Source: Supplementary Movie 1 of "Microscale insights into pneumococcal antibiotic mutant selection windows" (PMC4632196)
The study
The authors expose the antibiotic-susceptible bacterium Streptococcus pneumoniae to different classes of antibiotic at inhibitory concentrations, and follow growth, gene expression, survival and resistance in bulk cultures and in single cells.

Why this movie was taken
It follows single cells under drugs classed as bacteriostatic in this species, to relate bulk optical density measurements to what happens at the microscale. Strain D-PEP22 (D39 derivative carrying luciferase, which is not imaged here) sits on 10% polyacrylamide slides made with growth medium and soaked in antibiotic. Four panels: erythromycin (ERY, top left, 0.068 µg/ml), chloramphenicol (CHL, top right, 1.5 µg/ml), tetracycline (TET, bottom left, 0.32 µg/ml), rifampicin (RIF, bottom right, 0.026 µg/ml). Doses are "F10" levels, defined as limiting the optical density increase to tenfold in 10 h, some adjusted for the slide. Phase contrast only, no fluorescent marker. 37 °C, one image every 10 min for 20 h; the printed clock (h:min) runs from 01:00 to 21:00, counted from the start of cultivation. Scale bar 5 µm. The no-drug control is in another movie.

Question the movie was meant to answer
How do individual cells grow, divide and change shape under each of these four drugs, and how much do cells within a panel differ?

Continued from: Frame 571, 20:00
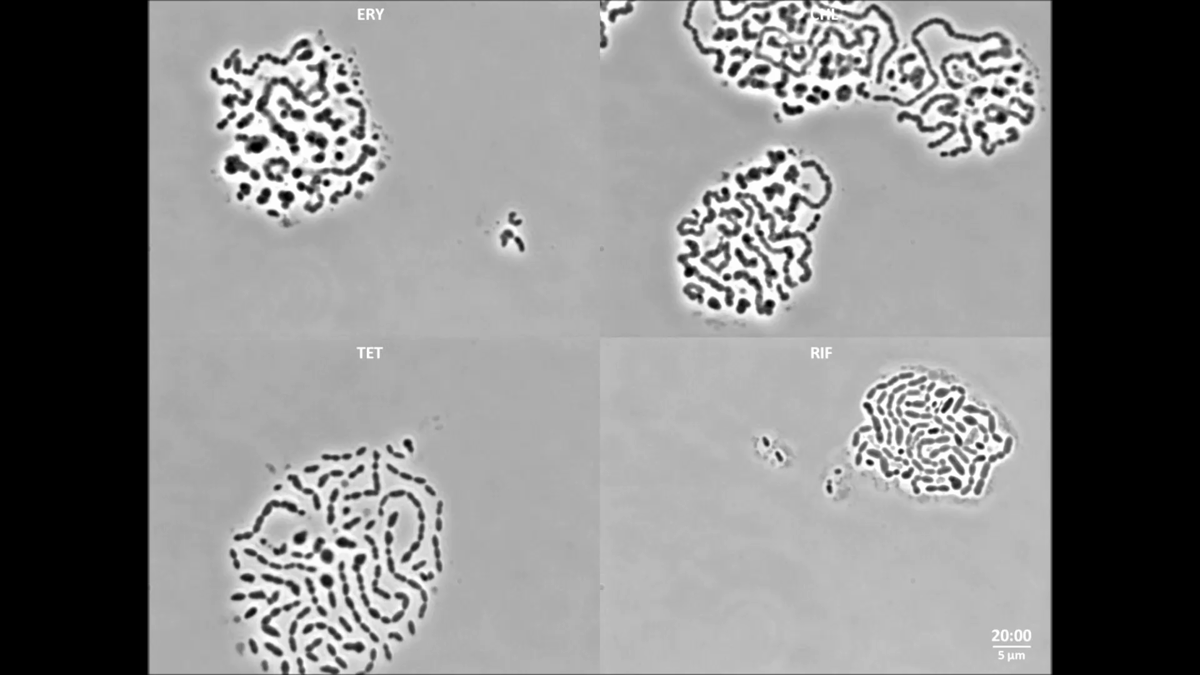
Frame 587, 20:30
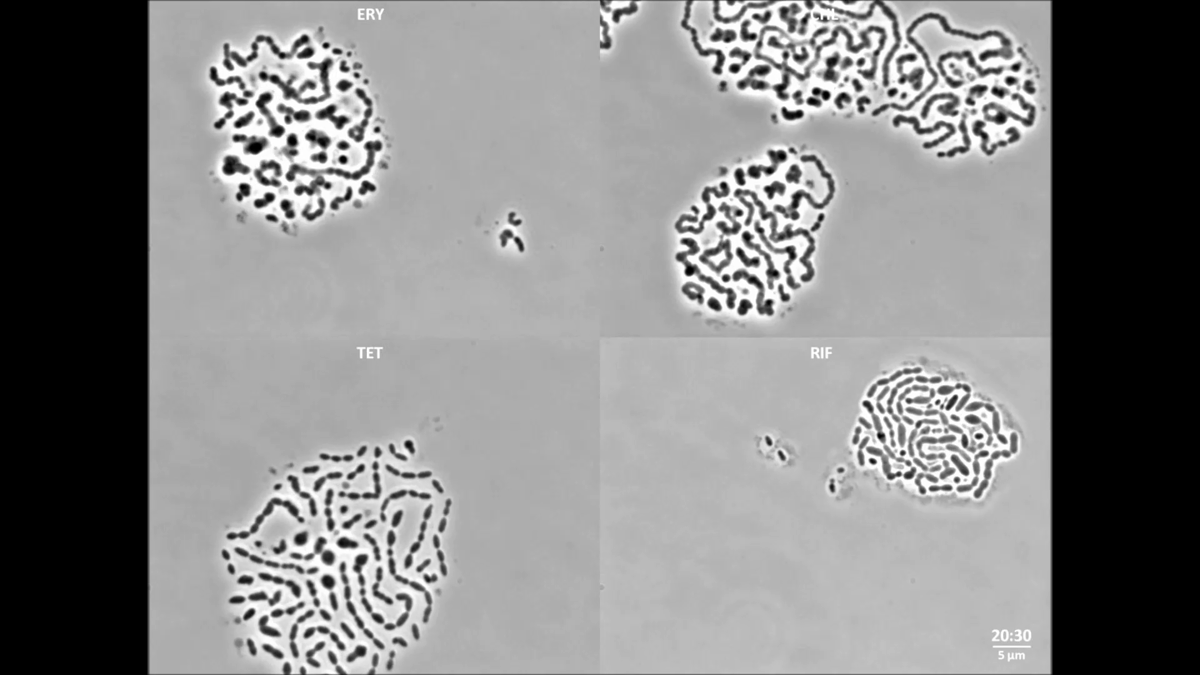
Erythromycin's large colony grows and breaks up at the same time: its dark cell area and footprint each rise by about 11% in 30 min, while lysis cuts its chains. Its long inner chain loses its arched continuity between 20:00 and 20:10, leaving two dense segments with a pale smear at the break, so a linking cell probably lysed. The lower segment breaks again by 20:30 beside fresh debris. A pale patch also appears inside the rim by 20:10 as the chain around it bows outward, and more debris appears at the lower edge between 20:20 and 20:30.

Tetracycline's hooked chain parts at its bend between 20:00 and 20:10 and then straightens, but its cells stay dense, so this looks more like separation under bending strain than death. The colony's flanks spread slightly, and the central thick cells survive.

Rifampicin's long-lived thick cell at the right colony's lower edge finally empties between 20:00 and 20:10, after standing dense for hours, yet the colony still gains about 6%. Chloramphenicol's chains creep outward, still joined. The small static groups are unchanged.

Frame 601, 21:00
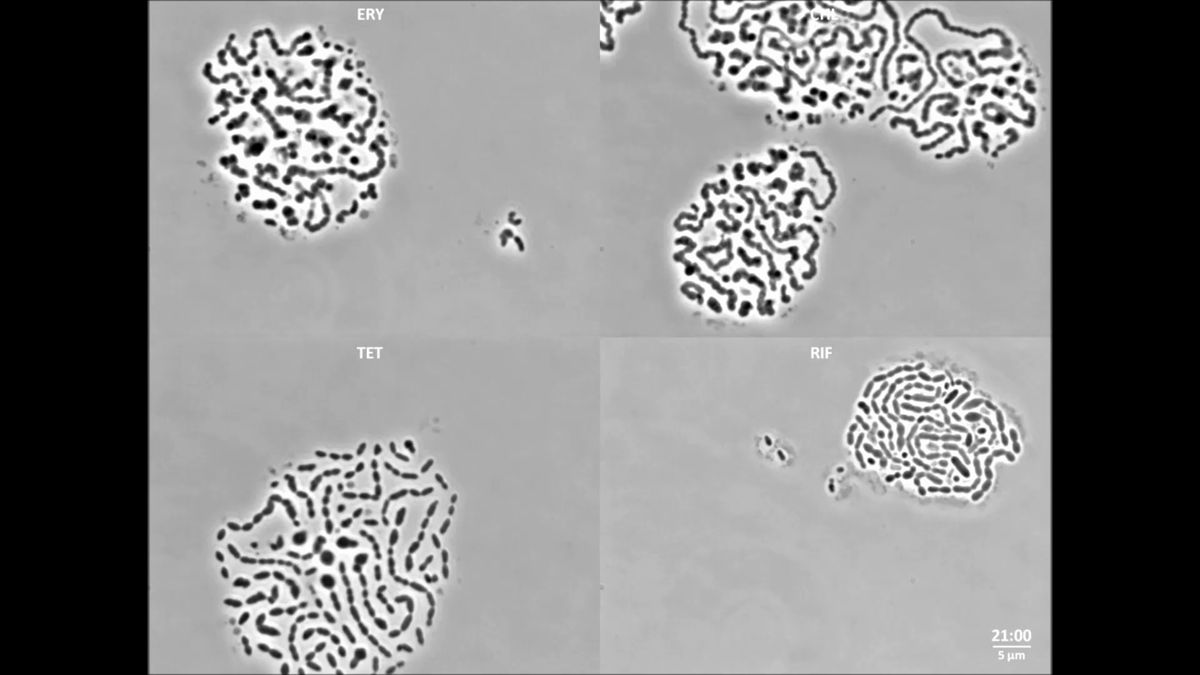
Death and slow growth still run side by side as the movie ends at 21:00, and "bacteriostatic" here hides both. Erythromycin's dense clump at the rim keeps its mass until 20:50, then shrinks sharply by 21:00 beside fresh debris, while a curled chain near it has unrolled and stayed dense.

Chloramphenicol now loses cells again: a dark group at the upper colony's lower edge is reduced to pale specks between 20:50 and 21:00, and the short detached piece beside the lowest colony lost part of itself by 20:50. Their joined neighbours remain intact, which again favours individual wall failure, probably autolysin-assisted.

Tetracycline's chains push both flanks slightly outward. Its central thick cells survive, but a slender pair beside them empties between 20:50 and 21:00, so swelling isn't required for lysis. Rifampicin's right colony also edges outward, although one dense interior cell loses its contents between 20:40 and 20:50. The small static groups are unchanged; whether they are dormant or dead would need regrowth after drug removal.

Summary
Pneumococci grow by adding wall and septa at midcell, which requires a steady supply of new proteins. All four drugs limit that supply: rifampicin by blocking transcription, the others by blocking translation. At these doses growth slowed but never stopped. Chains lengthened visibly by 01:50, and dark cell area rose about four- to sevenfold by 10:00; the no-drug cells in a companion movie of this study doubled in about 35 min. Lysis, seen as sudden loss of phase-dark contents, began under tetracycline by 04:00, erythromycin by 06:10, rifampicin by 06:20 and chloramphenicol by 09:40. Increasingly, a few productive families supplied most biomass while other groups stalled, shrank or died.

Thickened cells took different paths: some divided late, some persisted and some burst. Chloramphenicol's dark body became a lobed clump that partly emptied. Death also reached growing colonies, including the edge of rifampicin's by 07:10 and the interior of erythromycin's by 12:10. Yet every panel was still gaining cell area at 21:00. Between 17:00 and 21:00, erythromycin's large colony about doubled in dark area and rifampicin's right colony gained about 60%. Uneven wall synthesis with autolysin attack probably explains the lysis, but neither was measured.

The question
The movie answers this clearly in description, partly in comparison. Chloramphenicol cells mostly stayed joined in long folded chains, and all four founder lineages expanded (16:20, 21:00). Erythromycin gave one crowded colony, formed from two founders, of thick fragments, debris and curved chains beside a stalled group (18:50). Tetracycline combined beaded chains with rounded, bloated cells, and only two of five founders prospered (09:50, 18:50). Rifampicin gave slender rods and ghosts, with one of three founders prospering (16:20). Variation within panels was large: growth, arrest and lysis coexisted. However, few founders, one field per drug and no control in this movie prevent ranking the drugs or calling shapes drug-specific; chloramphenicol's upper colony also outgrew the field. Viability of static cells is untested.

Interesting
Daughter separation differed between drugs. By 16:20 chloramphenicol cells formed continuous chains while many rifampicin cells were separate. LytB separates pneumococcal daughters, and its loss gives long chains (PMC4633669), so its expression or activity may differ. I'm confident of the contrast here, but unsure of its cause. Replicate fields with a no-drug control, LytB measurements and a *lytB* mutant would test it.

Some cells swelled, then burst within 10 to 20 min, while adjacent cells usually survived (tetracycline, 18:30–18:40 and 19:30–19:40). This suggests individual wall failure more than spreading autolysin. My confidence is moderate, since resistant neighbours could look the same and a slender pair also lysed (20:50–21:00). LytA causes lysis after penicillin or in stationary phase (PMC6456293); whether it acts here is open. Fluorescent D-amino acids, FtsZ imaging, a permeability dye and a *lytA* deletion would help.

Founder fate often ran in families: rifampicin's two small groups stalled and dwindled for hours while the right lineage grew. Inherited ribosome content, prior damage or, less likely, a resistance mutation could explain this. So could differing stringent responses: *Bacillus subtilis* and *Enterococcus faecalis* that cannot make (p)ppGpp are killed by chloramphenicol (PMC10989873). With so few lineages, confidence is low. Lineage tracking with a ribosome reporter, drug washout, and regrowth and sequencing of the productive colony would separate these.

